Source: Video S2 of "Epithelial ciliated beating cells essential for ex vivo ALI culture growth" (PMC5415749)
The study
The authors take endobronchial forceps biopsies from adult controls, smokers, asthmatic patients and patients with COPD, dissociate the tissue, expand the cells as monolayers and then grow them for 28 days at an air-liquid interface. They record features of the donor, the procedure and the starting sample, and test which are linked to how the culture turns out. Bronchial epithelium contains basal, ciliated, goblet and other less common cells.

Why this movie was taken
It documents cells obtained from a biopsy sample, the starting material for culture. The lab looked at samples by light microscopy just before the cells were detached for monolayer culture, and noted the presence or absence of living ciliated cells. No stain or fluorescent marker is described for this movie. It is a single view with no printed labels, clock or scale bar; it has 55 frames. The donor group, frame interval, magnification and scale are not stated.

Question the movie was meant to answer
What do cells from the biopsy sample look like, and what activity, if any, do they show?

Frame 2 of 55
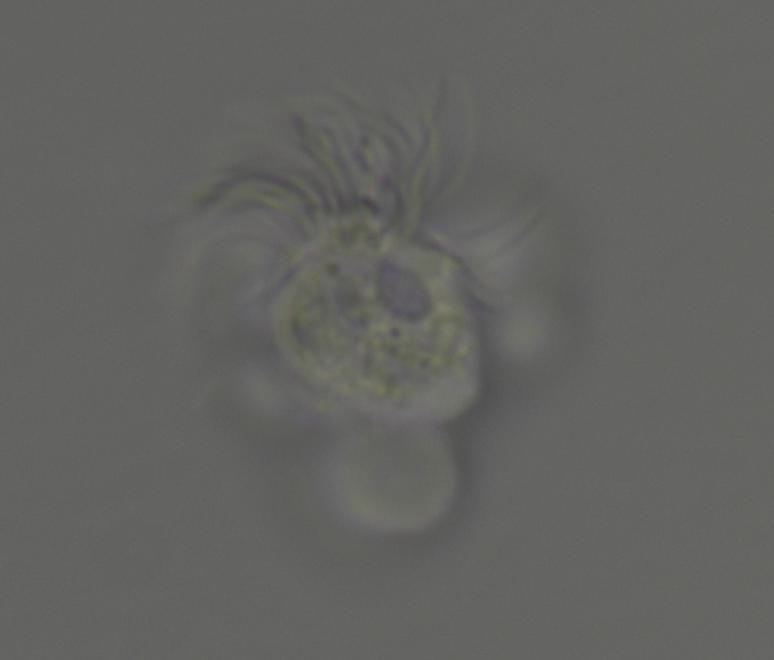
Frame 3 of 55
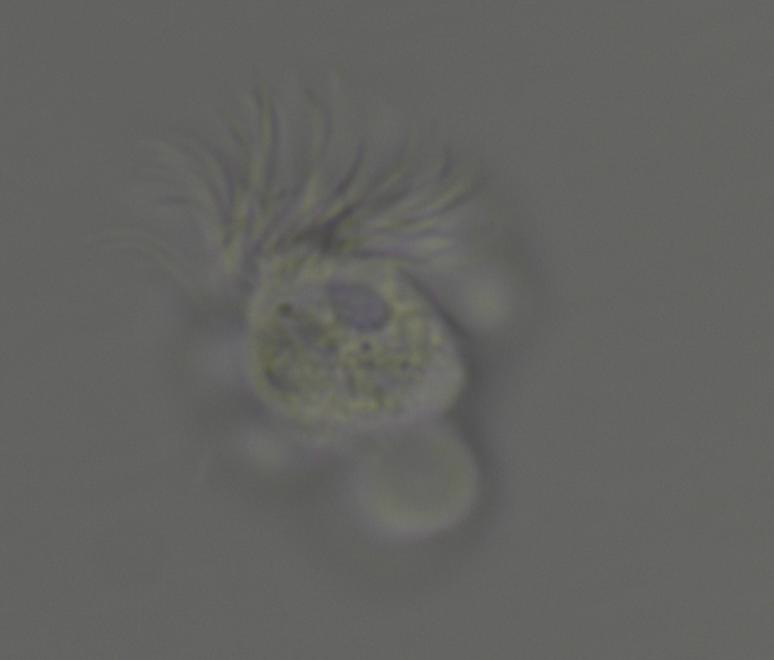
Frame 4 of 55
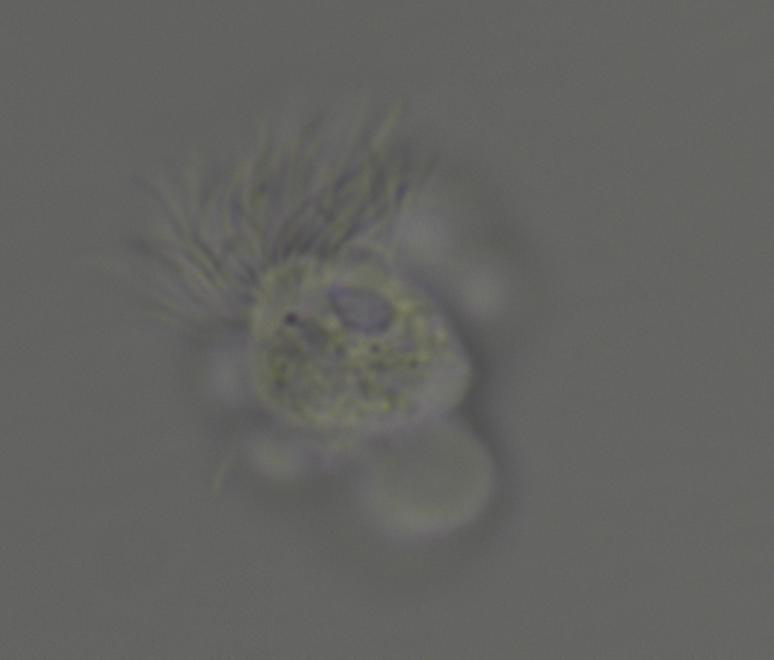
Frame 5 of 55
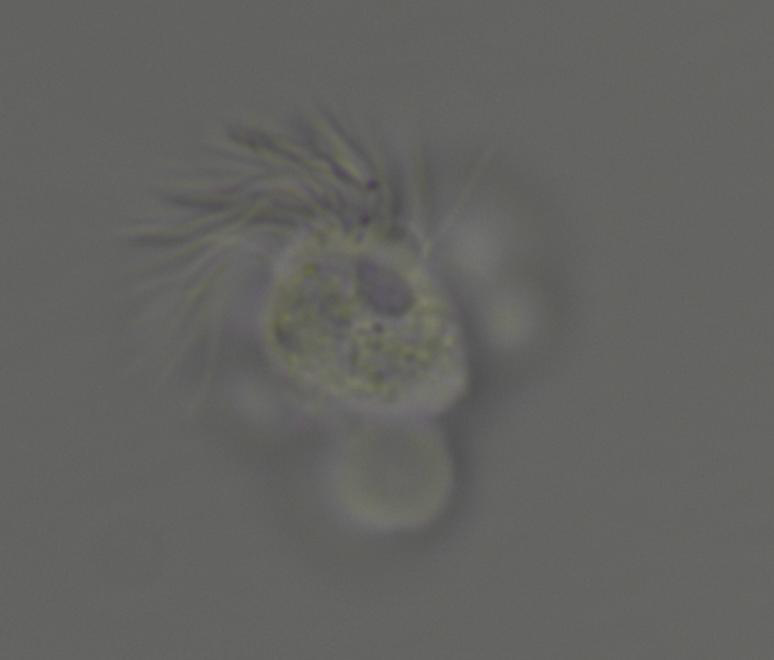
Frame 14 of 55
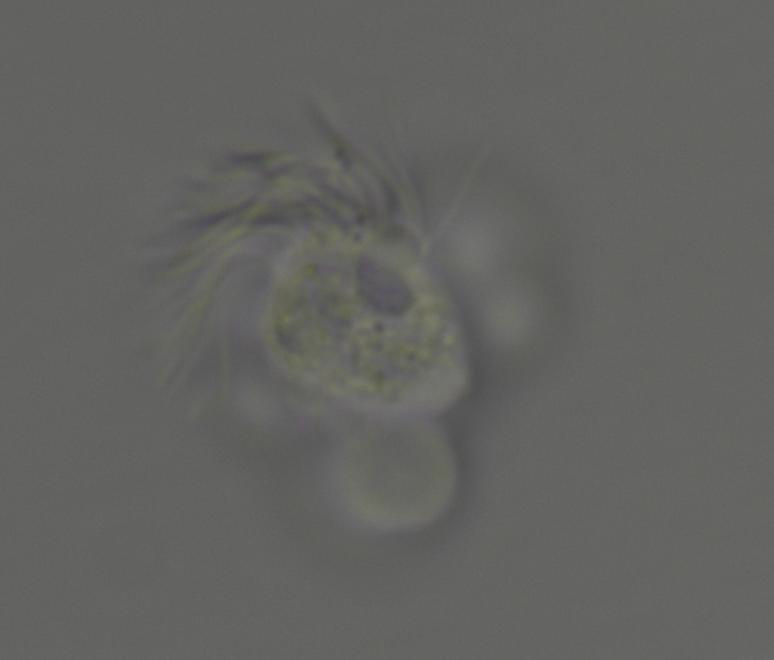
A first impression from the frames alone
The phase order across one cell looks symplectic: cilia upstream of the power stroke appear to lead. Seen: in frames 2, 11, 24, 33, 42 and 55 shoulder cilia near the oval body already lie low while central cilia are midway up and those on the opposite flank are still arched. In frames 28, 45 and 50 the main tuft is folded while a few shoulder cilia stand up or hook the other way. The straighter sweep, probably the power stroke, runs away from that shoulder. Inference: if the upstream shoulder leads, the wave travels with the power stroke, which is symplectic. Known: antiplectic order is often described for mammalian airway cilia. A reversed apparent time order would flip both stroke and wave, so their relation would survive. The rounded apex also fans cilia outward, which can imitate a phase gradient.

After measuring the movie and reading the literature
Cilia on one cell beat nearly together
On one airway cell from a biopsy, the cilia seem to move as a wave mainly because they fan out from a rounded surface; once that is corrected most beat in step, with only a small early shift at one edge.

Limits first: this is one cell in one movie, the other movie could not be phase-folded, and no test of cause was possible.

An airway cilium sweeps straight in one direction (power stroke) and returns bent. If neighbours beat slightly one after another, a wave crosses the surface; it is symplectic when it travels with the power stroke. The first reader saw cilia on the shoulder nearest the oval body already low while others were arched, and suggested such a wave.

The picture is real. The movie holds about 12.6 beats of 4.37 frames, without repeated frames. The body rocks about 12 degrees each way, so I aligned frames to the body and ordered them by beat phase. All 9 quoted frames lie between phases 0.49 and 0.80, late power stroke and recovery, where the shoulder looks ahead.

Across the full cycle the order is mostly geometry. Against one image direction the shoulder is early in recovery (0.48 against 0.80 on the left) but late in the power stroke (0.33 against 0.10). A simulated fan of perfectly synchronous cilia on the same curved surface does nearly the same (0.64 against 0.86, and 0.35 against 0.05), while a true 0.3-cycle wave does not. With a measure that ignores fixed tilt, flank to right-centre are in phase to about 0.02 cycle, and the method recovers injected waves.

A small lead survives at the edge. The shoulder is ahead of mid-tuft by 0.060 cycle near the base (interval by beats 0.040-0.081), 0.049 and 0.029 further out, in 10, 9 and 8 of 11 beats. Smaller amplitude or a shifted sampling arc does not create or remove it. The next zone leads by 0.020, but the opposite flank shows no matching lag. Other measurements disagree on which stroke carries it: mid-level crossings say power onset, zero crossings say recovery and even a late power stroke. The shoulder's recovery is also earlier than the fan predicts. That inconsistency suggests a changed local waveform more than a pure delay, which is inference; contact with the neighbouring body is untested. I give a true timing bias 17%.

The source paper uses the videos only to show beating; its text passages, three figures and supplement say nothing on phase. Symplectic order is already reported for animal tracheas (PMC8827335), and curvature-made wave order for artificial cilia (PMC11284747). What remains is a modest edge lead in one detached human cell.

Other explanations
(1) True shallow symplectic timing across this cell (about 17%): for, shoulder leads in 10, 9 and 8 of 11 beats at three heights and right zone in 8, 8 and 7; against, no lead gradient from flank to mid (4-7 of 11 beats, flank), and power and recovery crossings disagree in sign. 
(2) Local waveform or contact at the shoulder, included in the best explanation: for, leftward limit +33 against +73 degrees in mid-tuft, neighbouring round body, partial defocus; against, simulated smaller amplitude alone gave no lead. Contact untested. Which stroke carries the lead depends on the measure: mid-level crossings give -0.09 at power onset and -0.03 in recovery (interval touches 0), zero crossings put it in recovery. 
(3) Projection: out-of-plane roll mixing planes (about 5% as the whole cause): for, a dark granule goes in and out of focus; against, the main tuft stays in phase under the same roll. 
(4) Antiplectic order (about 3%): needs a shoulder lag; overall phase shows a lead, although the power-stroke zero crossing at d=45 goes this way (+0.078, 0.004-0.160). 
(5) Aliasing or reversed time: frame interval unknown; it would flip stroke and wave together, and the base-first return favours forward order (inference).

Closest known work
Nearest: PMC8827335 (opened): in cow, pig, sheep, rabbit, turkey and ostrich tracheas the mean wave direction follows transport, stated as predominantly symplectic. Same: sign, airway cilia. Differs: whole tissue with mucus, no human, not within one detached cell. PMC11284747 (opened): identical artificial cilia on a curved surface show phase order set by base orientation. Same: curvature creates wave-like order. Differs: magnetic cilia whose stroke timing really shifts. PMC9940908 (opened): zebrafish nose; cilia on one cell beat at similar frequency, local synchrony with tissue waves. PMC9680496 (opened): review, wave direction varies and its control is open. PMC7468155 (opened): neighbouring airway cells start beats at different times. Left as new: only the small edge lead in one detached human cell.

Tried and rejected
Zero crossings relative to the drawn normal (noisy; give recovery -0.11 to -0.13 and power +0.03 to +0.08 over 150 px; kept as evidence against a simple lag). The 150 px harmonic gradient at d=45 was -0.020 with interval -0.052 to 0.019, but the zone comparison there gives 0.029 (0.012-0.044), so I no longer say that the lead vanishes with height; it weakens. Orientation at d=14 px (fixed edge texture at the shoulder). Frequency analysis of Video S1 (no usable peak). Searches for within-cell phase in human airway cells gave no direct match in the titles returned; not proof of absence.

